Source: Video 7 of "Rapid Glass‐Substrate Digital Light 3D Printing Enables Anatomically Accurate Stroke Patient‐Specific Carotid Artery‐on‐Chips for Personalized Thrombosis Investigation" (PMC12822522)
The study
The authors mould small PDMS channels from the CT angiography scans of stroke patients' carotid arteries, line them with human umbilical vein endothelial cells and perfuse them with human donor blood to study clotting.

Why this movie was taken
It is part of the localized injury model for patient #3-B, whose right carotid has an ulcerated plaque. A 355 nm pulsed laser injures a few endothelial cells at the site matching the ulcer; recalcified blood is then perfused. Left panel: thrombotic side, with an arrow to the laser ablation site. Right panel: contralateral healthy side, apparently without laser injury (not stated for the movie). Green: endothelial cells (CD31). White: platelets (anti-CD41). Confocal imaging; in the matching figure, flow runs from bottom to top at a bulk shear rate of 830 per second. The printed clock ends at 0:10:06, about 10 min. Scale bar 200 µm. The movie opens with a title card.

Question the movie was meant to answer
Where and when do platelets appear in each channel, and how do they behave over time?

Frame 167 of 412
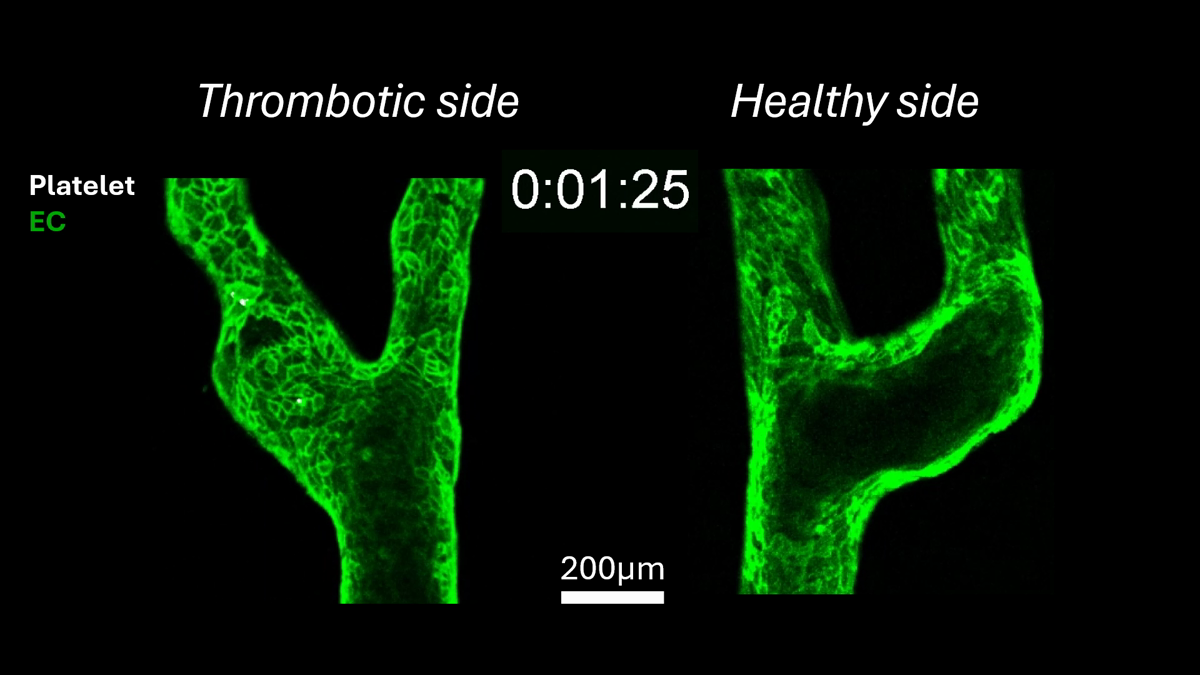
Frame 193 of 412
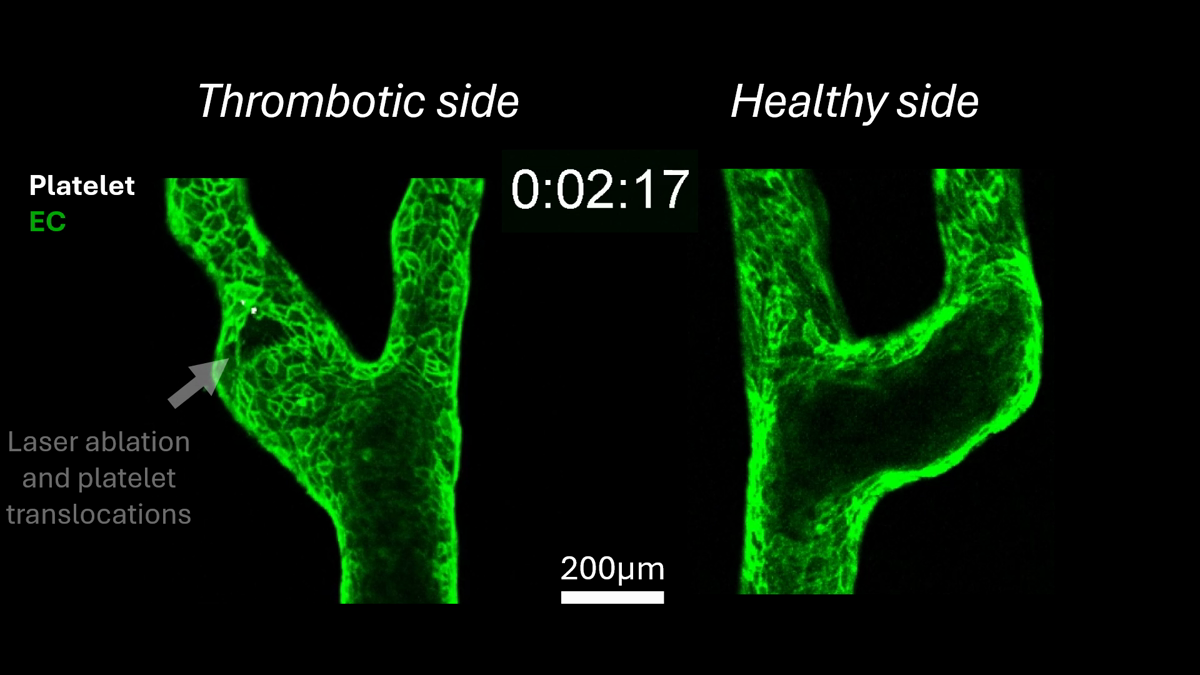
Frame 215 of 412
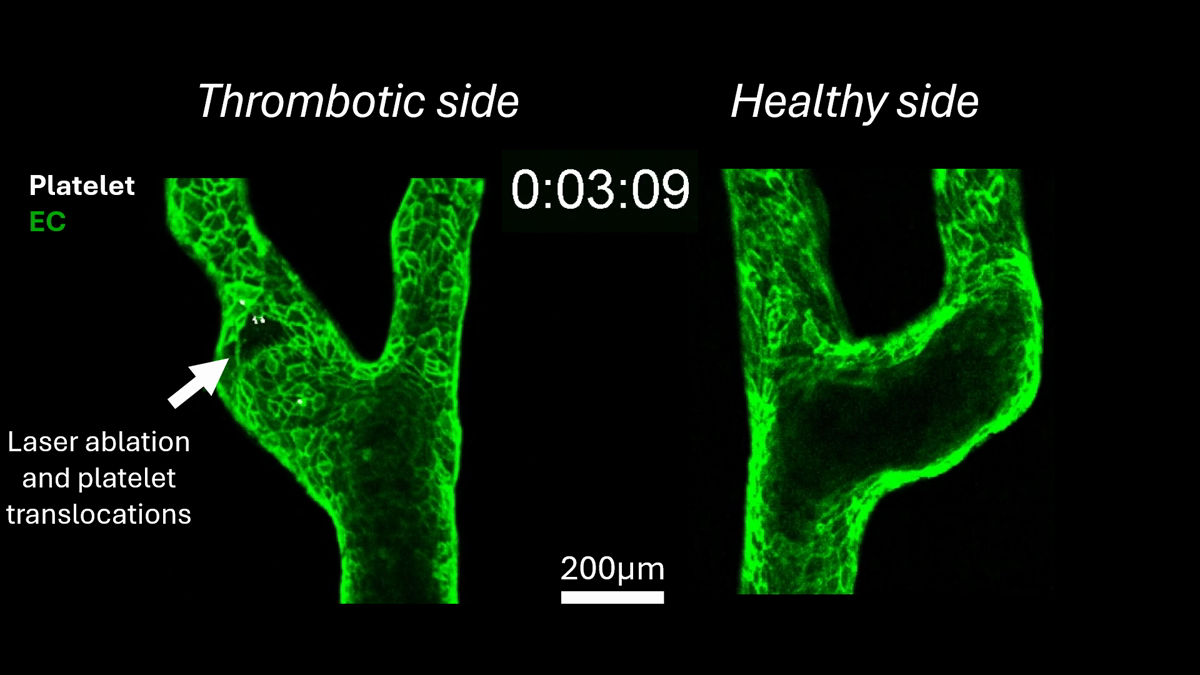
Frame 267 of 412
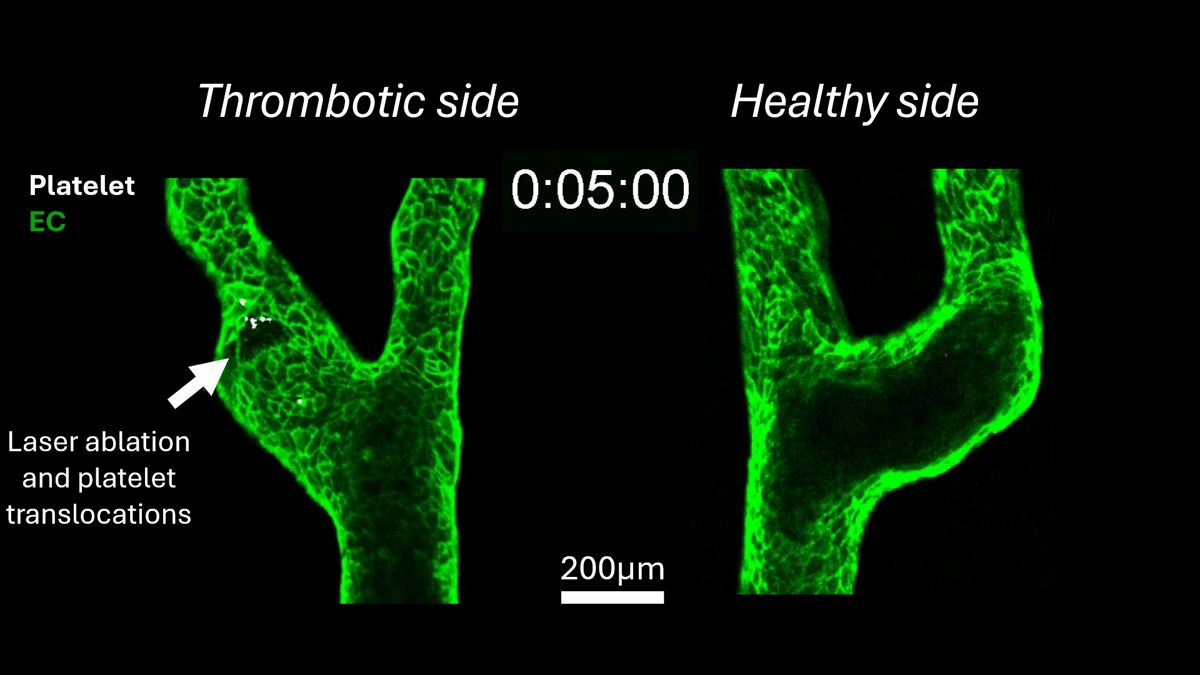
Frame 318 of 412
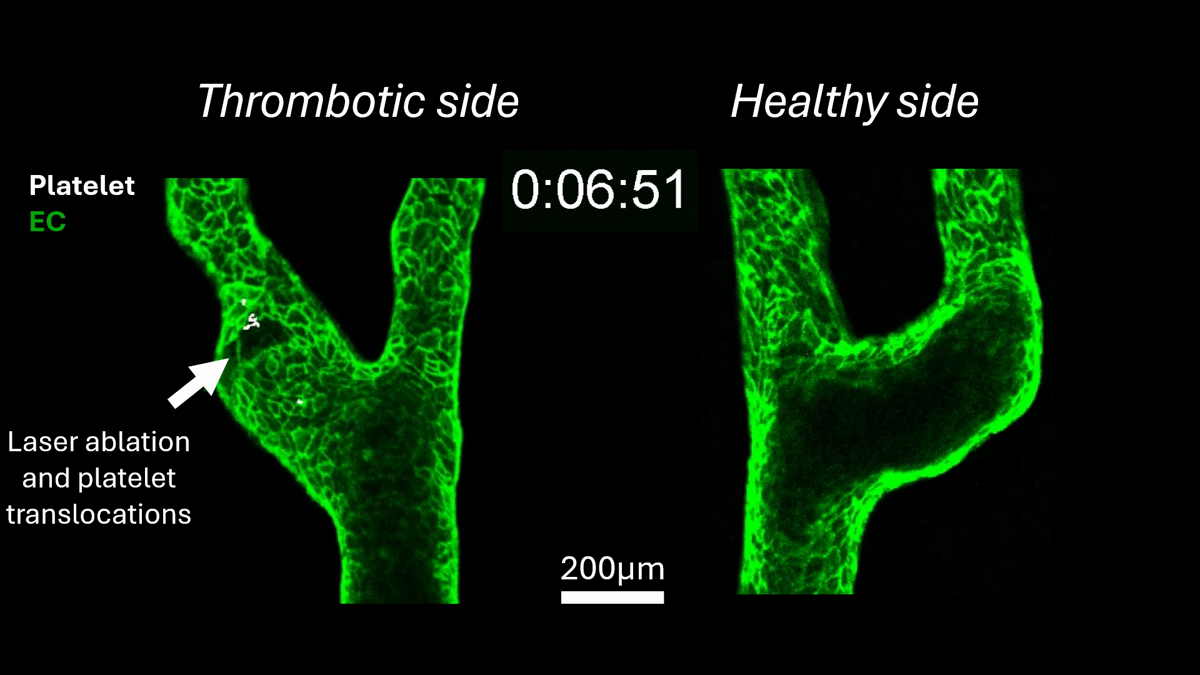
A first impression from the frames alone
For almost 7 minutes platelets prefer CD31-positive cells beside the injury and leave most of the exposed patch empty. The frames show the earliest anti-CD41 deposits about 35-40 µm to the branch side of the gap, then at its branch-side rim, while most of the CD31-free patch stays free of platelets until the late burst. If the patch were simply exposed matrix, it should be the stickiest place. The adhesive signal may instead come from damaged but still attached neighbours (for example von Willebrand factor released from Weibel-Palade bodies), or from slower flow just past the defect. The laser may also have altered the coating in the patch. The cause is inference.

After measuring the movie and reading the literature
First platelets sit downstream of laser wound
In one chip, the first clotting cells seen after a laser injury sit on one unusual vessel-lining cell about 40 µm downstream, then along the wound's downstream edge, while no signal appears in the wound's upstream half for almost seven minutes.

The cause cannot be tested from this movie: there is one injured chip, one focal plane, no pre-laser platelet signal and no stain for adhesive proteins. What can be tested is where platelet signal appears.

In the first image after the laser, a spot lies 40 µm downstream of the gap on a CD31-positive cell. Platelets then appear there and at the downstream rim. The upstream half of the gap has no signal in 63 of 63 distinct frames before the late burst. Of 39 new platelet-channel components near the gap in that time, 36 are downstream, 3 on upstream cells and none in the upstream half of the gap. These are repeated events from one run.

The claim that platelets prefer CD31-positive cells for almost 7 minutes is half right. In raw area the cells carry more signal in 56 of 63 frames. But the gap is small. Per unit area, the adjacent downstream cells lead only until about 3 min; then the gap's downstream half is about 2.5 times denser (80.8 against 32.2 per thousand). New components arise in the gap at about twice its share of area (8 of 39 against 10%). The lasting contrast is downstream against upstream, not cells against gap.

The first site is not a typical wound neighbour. It was conspicuously bright before the laser, and a second first-frame spot sits on another bright cell about 130 µm upstream. Pre-existing unhealthy cells or labelled debris are as plausible as laser-damaged neighbours.

The premise that the patch should be stickiest is also doubtful. The coating is fibronectin, which holds platelets weakly and less so at higher shear (PMC13365112). A weak patch with platelets held at downstream edges is my preferred account, at about 45%; the later density inside the downstream half counts against a simply non-adhesive patch. Optics are the main rival: the platelet plane was 30 µm above the floor with a normal pinhole, the CD31 pinhole was wide. Late signal in the upstream half (31 of 31 frames) shows only that a thick mass is visible there.

The paper reports translocation and more events in the downstream high-shear box, but not, in what was read, the empty upstream half or the early cell-bound platelets. The nearest opened paper, PMC11025363, found activated platelets between naturally stressed cells and none beside laser-treated ones. What is left as new is a map of time and place in one run, probably explained by coating, flow and optics.

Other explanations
(a) Focal-plane bias, about 30% as main cause. Platelets were imaged with the default pinhole at one plane 30 µm above the lumen floor, CD31 with a wide 800 µm pinhole; thin platelets on a lower part of the patch could be missed. For: the upstream half shows signal only once the aggregate is large. Against: platelets are seen in the downstream half; red background in the upstream half changes little (1.4 to 2.0). Not excluded.
(b) Injured neighbours releasing VWF or turning sticky, about 15%. For: the paper shows a platelet string after ablation; raw white area is mostly on CD31-positive cells. Against: the first site is not on the rim and was bright before the laser, with a matching spot upstream; five of eight rim sectors stay empty before the burst.
(c) Laser-altered coating, about 5%: no evidence either way.
(d) Slower flow behind the defect, about 5%: the paper's simulation shows shear rising at the injury and a high-shear box downstream.
Caveat on the first two spots: debris or dye overlap on CD31-bright spots. For: brightness match, immediate appearance, one hardly moves; Methods name Atto 488 for anti-CD41 but 550 nm excitation for platelets. Against: the downstream spot changes shape, grows and vanishes at frame 250. Pre-laser frames carry no white at all, so earlier presence cannot be judged.

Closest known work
Nearest: PMC11025363 (opened), femtosecond laser on single endothelial cells in a perfused layer. Abstract: activated platelets bind preferentially near single stressed cells. Results: CD62P-positive platelets only between naturally stress-prone cells, none near laser-treated cells. Same: platelets at unhealthy attached cells rather than the laser target. Differs: platelet concentrate, no denuded patch, no upstream-downstream map, fixed endpoint. Left as new: only the time and place map around a denuded patch, in one run.
PMC13365112 (opened): weak platelet adhesion on fibronectin, falling with shear; no cells or wound.
PMC10231982 (opened): commentary on mouse laser injury; phosphatidylserine on the injured wall and, in a third of injuries, on the opposite wall without platelets; no platelet map around a gap.
PMC8431756 (opened): mouse laser thrombus on a small area of exposed matrix; cites leukocytes adhering to activated endothelium downstream. Similar theme, other cell type.
PMC7911484 (opened): platelet adhesion over fixed HUVECs is comparable on fibronectin and collagen; no wound.
PMC11584422 (not opened; abstract): VWF strings on endothelium recruit platelets.
PMC12822522 (opened): the source paper.

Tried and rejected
Drift, threshold (70, 90, 140) and gap outline do not change the regional order. A preference for CD31-positive cells through the whole 7 min holds in raw area (56/63 frames) but not per unit area after 3 min, so it was narrowed. The statement that the healthy panel is free of white was withdrawn: 9/96 frames have some. Video 6 has small white spots on uninjured cells and a late burst in its 10 mM part, but no gap. Ten literature searches found no report of the same spatial pattern; this is not proof of absence.

